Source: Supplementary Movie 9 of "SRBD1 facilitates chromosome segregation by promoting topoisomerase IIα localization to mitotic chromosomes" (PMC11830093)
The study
The authors use human HCT116 colon carcinoma cells in which both SRBD1 copies carry an auxin-inducible degron (mAID-mClover), so that adding 5-Ph-IAA rapidly destroys the protein. They film dividing cells to test what SRBD1 does, alone or combined with siRNA depletion of condensin subunits.

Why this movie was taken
It is one of a set comparing siRNAs in degron clone 1. This cell was transfected with siRNA against CAP-H, a condensin I subunit, 48 h earlier. Cells were held in G2 with the CDK1 inhibitor Ro-3306, given 1 µM 5-Ph-IAA for 1 h to degrade SRBD1, then washed and released into mitosis just before imaging. Red is H2B-mCherry, a histone label showing chromatin. Single panel, spinning-disk confocal, 60x oil objective; 12-16 planes 1 µm apart were collected, by the methods every 2 min for synchronized cells. How the planes are displayed is not stated. No clock or scale bar is visible in the frames seen; many file frames are repeats.

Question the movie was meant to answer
How do the chromosomes behave through mitosis when both SRBD1 and CAP-H are depleted, and what do the resulting nuclei look like?

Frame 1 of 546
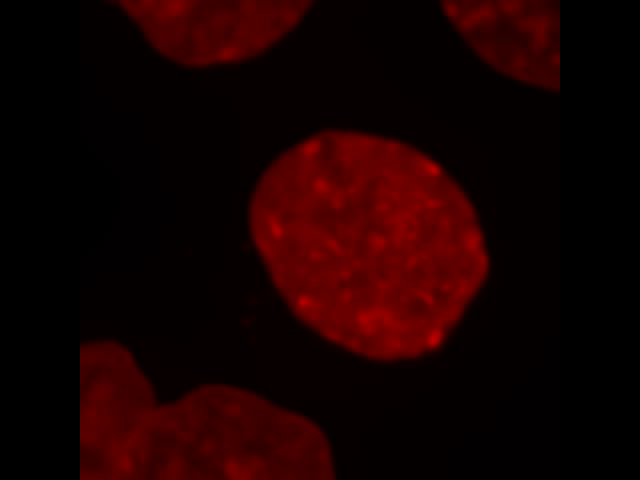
The central cell is poised at the G2-to-mitosis boundary, with its replicated genome still enclosed in an intact-looking nucleus. H2B-mCherry, which marks nucleosomes, fills a smooth-edged oval with mostly diffuse chromatin. Compact foci, several of them against the nuclear rim, are probably heterochromatin, while the dimmer patches could be nucleoli. The fine mottling and short threads might be the first hint of prophase compaction, but no separate chromosomes can be resolved, and the neighbouring nuclei also look like interphase.

Washing out Ro-3306 frees CDK1 to drive mitotic entry. Normally, condensin II starts compacting chromatin in the prophase nucleus. Condensin I, which contains CAP-H and is largely cytoplasmic until then, gains full access once the envelope breaks down. By extruding loops, the two complexes shape stiff chromatids, and with topoisomerase II they help sister DNAs disentangle so that the spindle can part them at anaphase.

Here CAP-H has been targeted by siRNA and SRBD1 by the degron, though this channel reports neither loss. Condensin II should remain, so the test is whether chromosomes lacking both factors can still compact, align and separate into well-formed nuclei. At this point the double depletion has not visibly disrupted the nucleus; its effects should matter most once mitotic forces act on the chromosomes.

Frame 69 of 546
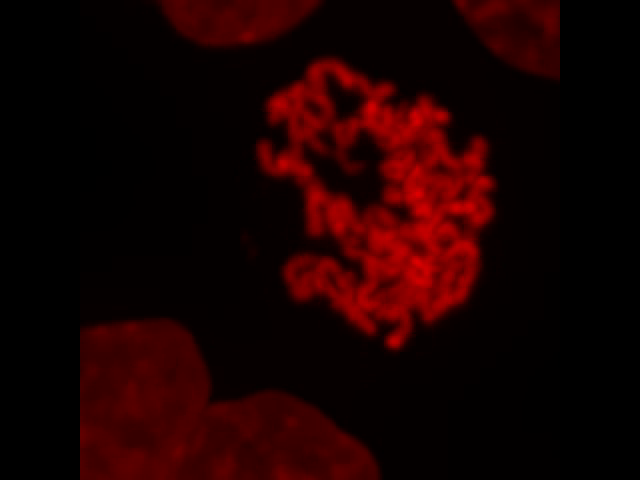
The cell carries its genome through prophase and, by the end of the interval, has very probably entered prometaphase. Compaction starts gradually: the early mottling, now supported as incipient prophase, coarsens into short threads while the nuclear outline stays fairly smooth. Thick, separately traceable chromosomes then appear quickly, and the outline becomes scalloped and finally breaks into protruding arms and loops. That loss of confinement suggests envelope breakdown, although no envelope marker is shown. H2B-mCherry brightens as nucleosomes pack more densely, while neighbouring nuclei remain in interphase.

Losing both targets, if depletion worked, therefore does not block compaction into rods. Condensin II, helped by mitotic histone changes and ionic conditions, probably suffices for this step. The chromosomes look long and curled, but without a control that cannot be called a defect.

A chromatin-free cavity opens, then chromosomes partly invade it. It may mark a dissolving nucleolus or space taken by the forming spindle. No metaphase plate has formed, so disentanglement remains untested.

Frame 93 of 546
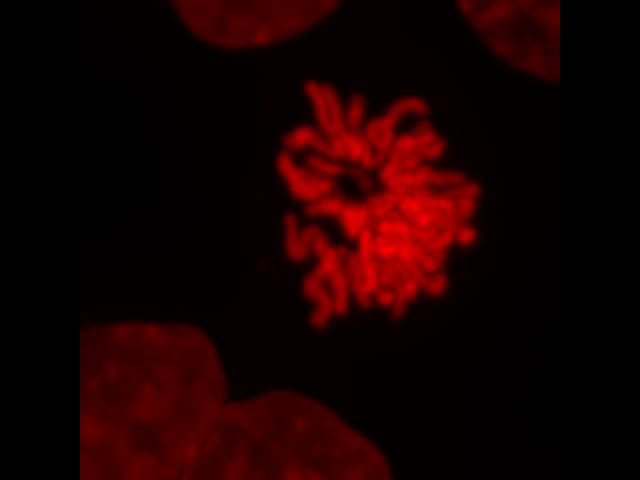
The spindle has probably captured the chromosomes and is gathering them into a prometaphase rosette. The scattered tangle first draws inward, then its arms swing outward and straighten, until many radiate like spokes around a smaller chromatin-poor centre. This arrangement fits kinetochores held near the spindle while chromokinesins on microtubules push the arms away. It also makes spindle space the likelier explanation for the earlier cavity, although neither spindle nor centromeres are labelled.

The chromosomes continue to shorten and thicken, so compaction proceeds after probable envelope breakdown despite the intended loss of CAP-H and SRBD1. Condensin II may sustain it. Several arms appear as parallel strands, most clearly at the top of the rosette; these could be resolving sister chromatids or simply adjacent chromosomes. Some peripheral arms remain bent, which could reflect low stiffness without condensin I, but prometaphase arms also bend normally.

The rosette is uneven, with chromosomes crowded on one side, and no metaphase plate has formed.

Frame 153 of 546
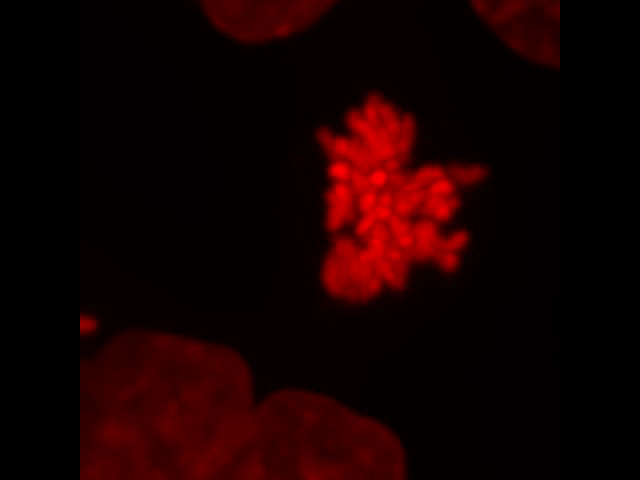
The spindle is probably trying to congress the chromosomes into a plate, but alignment remains incomplete. The rosette's chromatin-poor centre fills in first, and its long spokes shorten into stubby rods. The mass then changes outline more abruptly, passing through a cleft V-like form and ending as a narrower, elongated cluster, fairly flat on one side but with arms and chromosome clumps projecting from the other. Microtubule capture and kinetochore pulling could produce this gathering, while rotation of the spindle could turn the ring partly edge-on and exaggerate the narrowing.

Axial shortening therefore continues despite the intended depletions, presumably through condensin II. Rods remain distinguishable in much of the cluster, whereas one end forms a smoother lump where they cannot be separated. That lump could be overlapping chromosomes or chromatids that resolve poorly; H2B-mCherry alone cannot tell. The projecting chromosomes may be late to attach or align, which also happens in normal prometaphase. No sister separation is visible, so anaphase has not evidently begun.

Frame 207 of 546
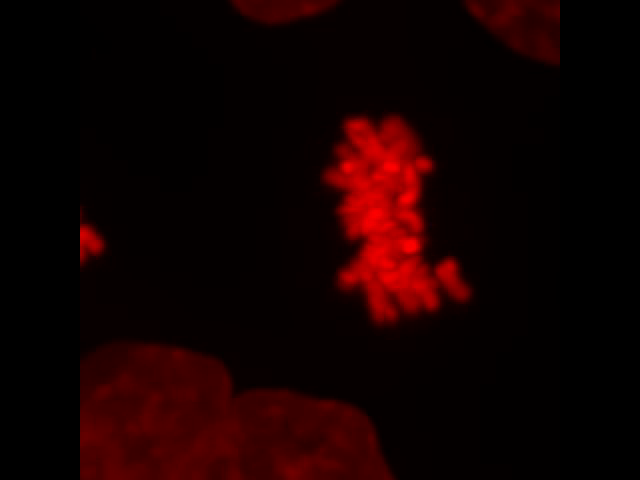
The spindle has now pulled most chromosomes into a rough metaphase plate, so congression works despite the intended loss of both factors. The side-projecting clumps draw inward, the mass pinches into a waisted form, and it then narrows into a thick, ragged band. The band tilts and swings back on the way, which probably reflects the spindle rocking.

Alignment is still incomplete. One short rod lies apart from the plate near one end, and other arms protrude. The rod may be attached incorrectly or still awaiting biorientation. If so, its kinetochore would be expected to keep the spindle checkpoint active and hold off anaphase, though no checkpoint marker is shown.

The smooth lump noted earlier opens into separate rods, so overlap explains it better than a failure of chromosomes to resolve. Individual rods stay short and distinct, yet this does not show that their sister DNAs are disentangled: cohesion still holds sisters together, and any remaining links would be tested only when anaphase begins.

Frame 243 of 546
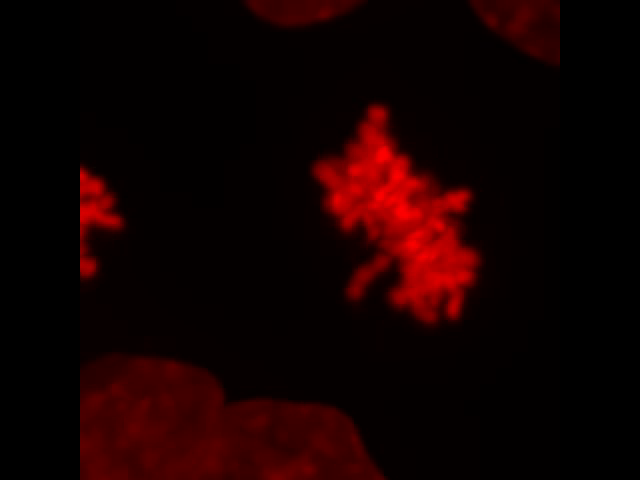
The spindle keeps the cell in a metaphase-like state, apparently still adjusting chromosomes rather than starting anaphase. The outlying rod is no longer separate by the next image and never reappears, so it was probably a late aligner that joined the plate, although it could have moved out of the displayed planes. The whole plate then turns steadily to an oblique angle, as expected if cortical dynein pulling on astral microtubules rotates the spindle.

Alignment does not become tighter. The band stays ragged and pinched at its middle, arms project from both faces, and one long arm comes to extend well away from the plate. Its centromere may be held at the plate while polar ejection forces push the arm outward, or the chromosome may be misaligned. Some arms briefly curve or loop, which suits the flexible chromosomes reported after condensin I loss but is not proof without a control. No sister masses separate, so disentanglement is still untested.

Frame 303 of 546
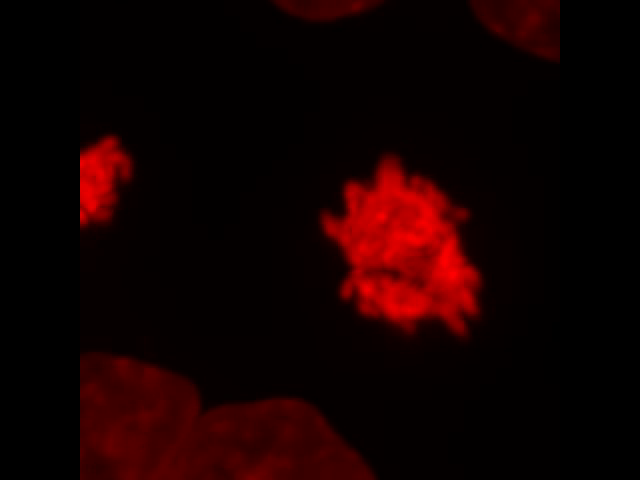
The cell now enters anaphase, but its sister sets do not part. At first the spindle still holds an edge-on plate of thick rods, with the long arm projecting from it. Then, within two or three images, the rods give way to finer, tightly packed strands and the band swells into a rounded disc, about a quarter wider across the plate and slightly shorter along it. This is what resolving sister chromatids should look like once separase cuts cohesin. In the companion movie of an SRBD1-proficient cell the same sudden switch from rods to fine strands marks anaphase onset, and two clear sets stand apart about four images, or 8 min, later. Tilting alone would not make each rod finer, although it may help to round the disc.

Here the disc reaches its full width and then begins to shrink again. A chromatin-poor patch becomes a narrow cleft across it, yet chromatin remains continuous on one side. The spindle may have pulled sister centromeres apart while links along the arms held, but neither is labelled.

The switch comes about 74 min after probable envelope breakdown, assuming 2 min per image, much as in the control cell (about 75 min). The checkpoint was therefore probably satisfied on schedule, and disentanglement is now being tested.

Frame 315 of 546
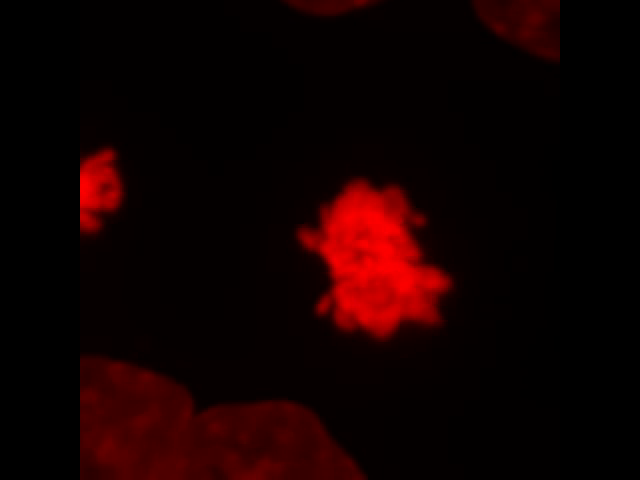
The attempted anaphase collapses back into a single compact mass. The cleft closes as the disc narrows and its tall upper projection shortens, and the fine strands merge into a brighter, waisted body of two broad lobes. Its projected area shrinks by about a sixth while its H2B-mCherry brightens by about a tenth, so the chromatin is packing closer together or overlapping more along the viewing axis. In normal cells chromatids reach their greatest compaction in early anaphase (PMC6028534); here the same shortening may draw linked sisters together instead of pulling two sets clear of each other. In the companion movie of SRBD1 loss alone, the chromosomes also loosen into fine strands and then contract into one mass.

The cleft's closure means that any gap between sister sets was not maintained. Sets stacked along the viewing axis remain possible.

Short arms still project at several points around the rim, including a rod near the lower lobe, and the whole mass starts to move sideways. The failure is more likely a mechanical block to sister separation than a wait for attachment, though no link between sisters is labelled.

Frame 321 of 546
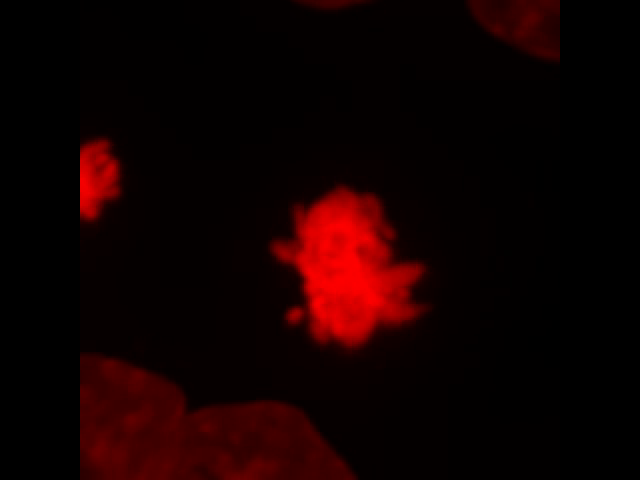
The cell carries its unseparated chromosomes toward one side as a single mass, in what is probably a failed anaphase. In a single step the mass moves by about a sixth of its own width, while the waist between the two lobes fills in and the body straightens. In the companion movie of SRBD1 loss with labelled tubulin, the unseparated mass also slides to one end of the cell as the spindle reorganises. Unequal pulling from the two poles on sisters that stay joined could do this, as could cortical contraction, but neither spindle nor membrane is marked here.

The rod on the leading side of the lower lobe now appears as a separate spot just off the mass, although it could be the end of an arm whose link lies outside the displayed planes. On the trailing face, two arms or small bundles splay outward and taper. Their position suggests arms lagging behind the moving mass, perhaps still held by microtubules or by links to other chromatin; reduced stiffness after condensin I loss could help them taper, but that is a guess.

No pair of sister masses appears.

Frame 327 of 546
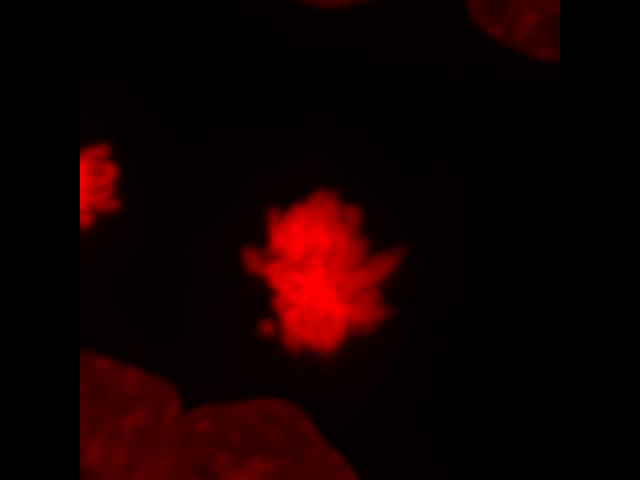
The cell keeps pushing or pulling the whole unseparated chromosome mass to one side. In a single step the mass moves by about a fifth of its own width, while the interphase neighbours stay in place. Pulling by one pole could do this, and so could contraction or movement of the whole rounded cell, which cannot be excluded without a membrane marker.

The detached spot travels with the mass at nearly the same distance, so it is probably joined to it by an unseen arm or held by the same microtubules, rather than drifting free. It dims slightly, perhaps by moving in depth. On the trailing face, one tapered arm lengthens and swings outward, while its partner shortens and blends into neighbouring chromatin. A lengthening arm on the trailing side suits chromatin being drawn out as the mass moves away, although a change of angle would look similar.

There is still only one mass after the attempted anaphase, so the sisters have not disjoined.

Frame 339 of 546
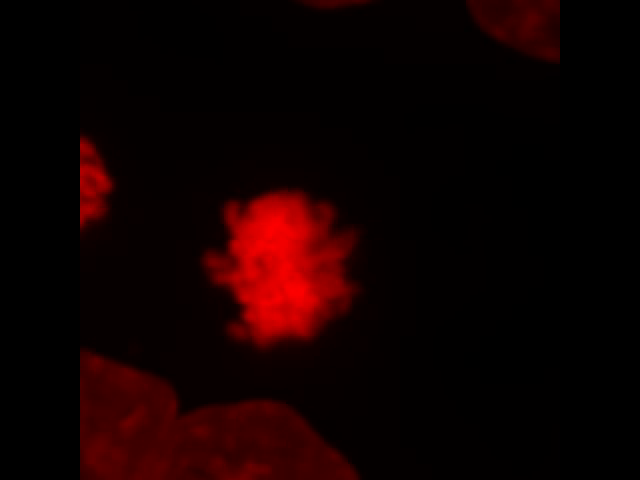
The unseparated chromosome mass keeps moving across the cell, first by another step as large as the last and then by a smaller one, while the interphase nuclei stay almost still. The slowing suggests that it is nearing the side of the rounded cell, or that the force moving it is fading, though no cell edge is visible.

The outlying spot becomes a short rod touching the edge of the mass and stays there. It was therefore more likely the end of an arm whose link lay out of view than a chromosome left behind. On the trailing face, the long tapered arm keeps its length at first, then shortens and dims as it swings inward or tilts in depth.

The core becomes broader and less waisted, with a small chromatin-poor gap, and its H2B-mCherry begins to fade slightly from its peak brightness. The mass may be loosening after its tightest packing, although turning in depth would also broaden it. Stubby arms still fringe both faces, so the chromosomes remain condensed, and sisters have not formed two sets.

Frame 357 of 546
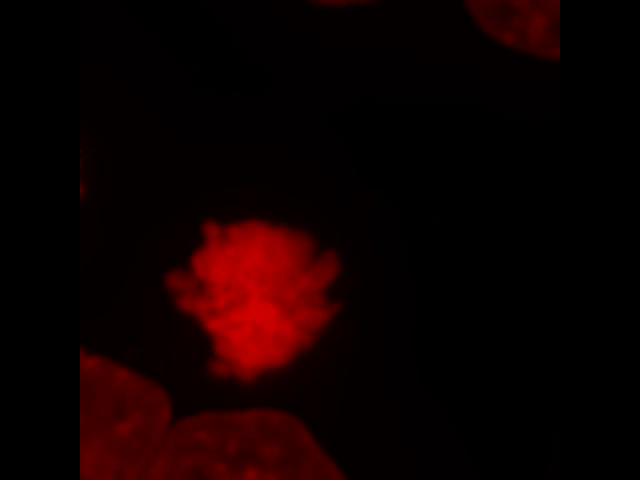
The cell is probably starting to leave mitosis with its genome still in one mass. The core, especially its upper half, widens by about a tenth in area while its H2B-mCherry brightness falls by about an eighth. The summed signal drops only slightly and the interphase neighbours dim by about 3%, so the chromatin is mostly spreading out rather than bleaching. Early decondensation fits the timing: about 20 to 26 min have passed since the rods split into fine strands, and the separated sets of the SRBD1-proficient companion cell begin to fade and widen about 20 min after the same point. Turning of the mass in depth could add to the change. The small chromatin-poor gap persists at first, then largely fills in.

The mass keeps drifting toward the neighbouring interphase nuclei in small steps. Its fringe of stubby arms, including the rod at the lower edge, largely keeps its arrangement, so the chromosomes travel together. Another cell's condensed chromatin also slides out of view at the edge, which makes movement of whole rounded cells somewhat more plausible. No two sister sets appear.

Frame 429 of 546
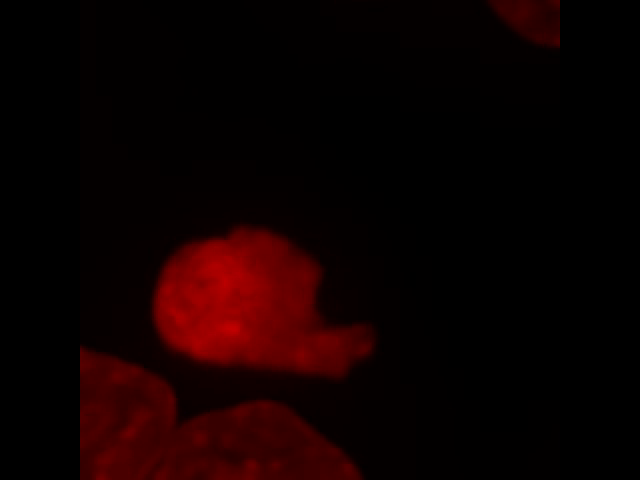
The cell now exits mitosis without dividing its genome into two separate sets. The chromosome mass first stretches by about a third in length, sending a broad, dimmer lobe back toward the place the plate had left. The lobe then narrows to a blunt tail. Meanwhile the main body loses its fringe of arms, becomes rounded and smooth-edged, and takes on a mottled texture, as expected when chromosomes cluster, decondense and are enclosed by a new envelope, though no envelope marker is shown.

A cleavage furrow closing on chromatin that lies across it could explain both the lobe and its narrowing. In the companion movie of SRBD1 loss with labelled tubulin, microtubule bundles gather at a constriction through which the unseparated chromatin is squeezed. No membrane or tubulin is labelled here, so the furrow remains probable rather than seen, and overlapping sister sets in depth remain possible.

Persistent sister DNA links are the likely reason that anaphase failed. Condensin II need not simply be too weak to remove them: in the companion CAP-D3 siRNA cell, which lacks a condensin II subunit as well as SRBD1, the sisters part into two sets. That suggests condensin II activity without SRBD1 helps create or preserve the block.

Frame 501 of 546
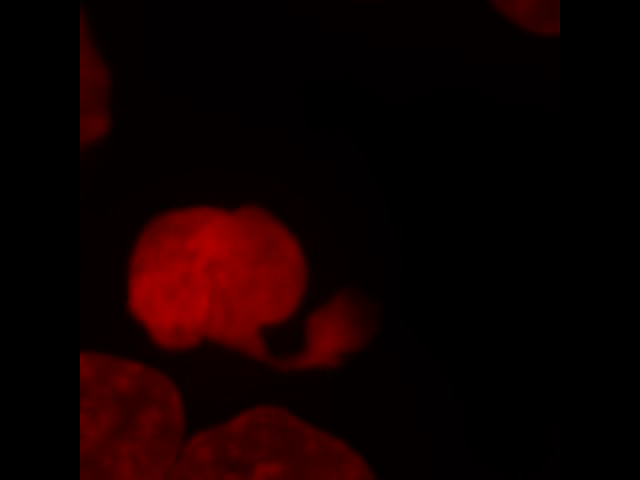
The cell is probably rebuilding one misshapen nucleus from a genome it failed to divide. The main body keeps about the same projected area and H2B-mCherry brightness, so it reshapes rather than swells; nuclear import and expansion behind a new envelope are not yet evident. It still has no chromosome arms, and its side facing the tail rounds into a smooth lobe. A bulge forms later on the opposite side, as if the envelope followed an uneven chromatin mass.

The tail narrows first, then lengthens and curls away. By the end its tip is a blurred swelling, partly out of focus, joined to the nucleus by a thin neck. Persistent sister DNA links could hold this chromatin bridge together while a cleavage furrow or cell movement draws it out, though membrane and cause are unseen. The neck remains continuous, so no separate micronucleus has formed.

The brighter, mottled part and the dimmer, smoother part of the body could be overlapping sister sets, but their continuous chromatin favours a single lobed nucleus, probably holding most of the unsegregated genome.

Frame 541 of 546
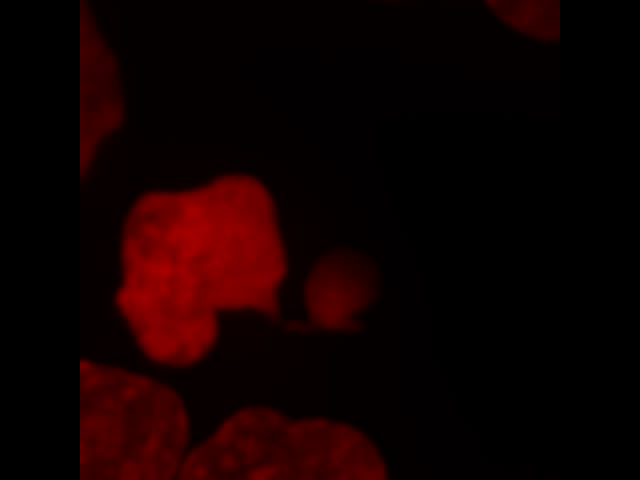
The cell finishes mitosis with one deeply lobed nucleus and a small chromatin body on a thinning bridge. The nucleus grows by about a tenth in area as its bulge becomes a distinct lobe and another lobe rises on the opposite side, probably as the envelope expands over unevenly packed chromatin while the cell respreads. The sharp seam between its mottled and smoother halves softens, favouring one continuous nucleus over two overlapping ones. Small dim patches could be nucleoli re-forming.

At the bridge's root the nucleus keeps a pointed corner, which suggests tension. The bridge thins and fades but stays traceable above background to the end, while the body beyond it rounds into a dim, blurred ball, perhaps within its own envelope. The ball and bridge hold roughly 7 to 8% of the displayed H2B-mCherry, an uncertain share because part of the ball may lie out of focus. A micronucleus-like body is therefore forming without having visibly broken away.

Compaction and rough alignment succeeded, but genome partition failed, consistent with unresolved sister DNA. In the companion movie, SRBD1 loss with non-targeting siRNA also fails to form two sets, so CAP-H loss is not needed for the failure and has not rescued it here. CAP-H depletion alone is not shown.

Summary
Condensins and topoisomerase II normally shape chromosomes and unlink sister DNA, so that the spindle can separate the sisters once cohesion ends. No clock is shown; the images change every six file frames, so at 2 min per image the times below are estimates. The cell begins with a smooth, intact-looking nucleus (frame 1, 0 min). Its outline breaks up near frame 57 (about 19 min), and by frame 69 it has compacted its chromatin into traceable chromosomes, probably in prometaphase. By frame 207 (about 69 min) the spindle has gathered most of them into a ragged plate, with one rod still apart. Near frame 280 (about 93 min) the thick rods suddenly become fine strands and the plate swells into a disc, the same change that marks anaphase onset in the control. Instead of parting, the strands draw back into one bright mass (frame 315, about 105 min), which moves to one side and begins to decondense by frame 357 (about 119 min). It then stretches a lobe back, which narrows to a tail (frame 429, about 143 min). The cell ends with one lobed nucleus and a chromatin body on a faint bridge (frame 541, about 180 min).

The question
The movie answers this for one cell. Chromosomes intended to lack SRBD1 and CAP-H still become distinct rods (frames 69–93) and congress into a ragged plate (frame 207). They attempt anaphase, then fail to separate into two sets (frames 280–357). The resulting chromatin is one large, deeply lobed nucleus with a thinning bridge to a much smaller, blurred body (frames 501–541). Persistent sister DNA links are a plausible cause, but spindle faults are not excluded. Companion movies help: the SRBD1-proficient cell separates two clear sets, while SRBD1 loss with non-targeting siRNA fails much as here. CAP-H siRNA therefore did not rescue this cell and is not needed for the failure. By contrast, siRNA against CAP-H2 gives two masses with a bridge and against CAP-D3 two clean sets, which points to condensin II rather than condensin I activity in the block. Each condition is one cell, neither depletion is shown, the spindle and membrane are unlabelled, and sisters overlapping in depth could mislead.

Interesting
First, anaphase appears to start on time but fail mechanically. Envelope breakdown to fine strands takes about 74 min here and about 75 min in the control, so a long checkpoint arrest is not evident, although the plate is broader (width about 0.53 of its length, against 0.42). I am fairly sure of the onset, less so of what holds the sisters. Label centromeres, add a cyclin B or separase reporter, and stain PICH.

Second, the unseparated mass travels about its own width to one side within 20 min (frames 298–358), and later a tail leads to a small body holding about 7 to 8% of the displayed H2B signal. One-sided spindle pulling followed by a furrow closing on the chromatin is probable: the tubulin-labelled SRBD1-loss movie shows a displaced mass, a constriction and a microtubule bridge. Here the furrow is a guess. Film membrane and tubulin, and measure DNA through full stacks.

Third, the final nucleus has a mottled part and a smoother part. It could hold two incompletely parted sister masses decondensing differently, or one mass of uneven thickness. Its brightness cannot prove doubled DNA, since this nucleus was already about 1.5 times brighter than its neighbours before mitosis. Confidence is low. Test with integrated 3D DNA content, centromere counts and lamin staining.

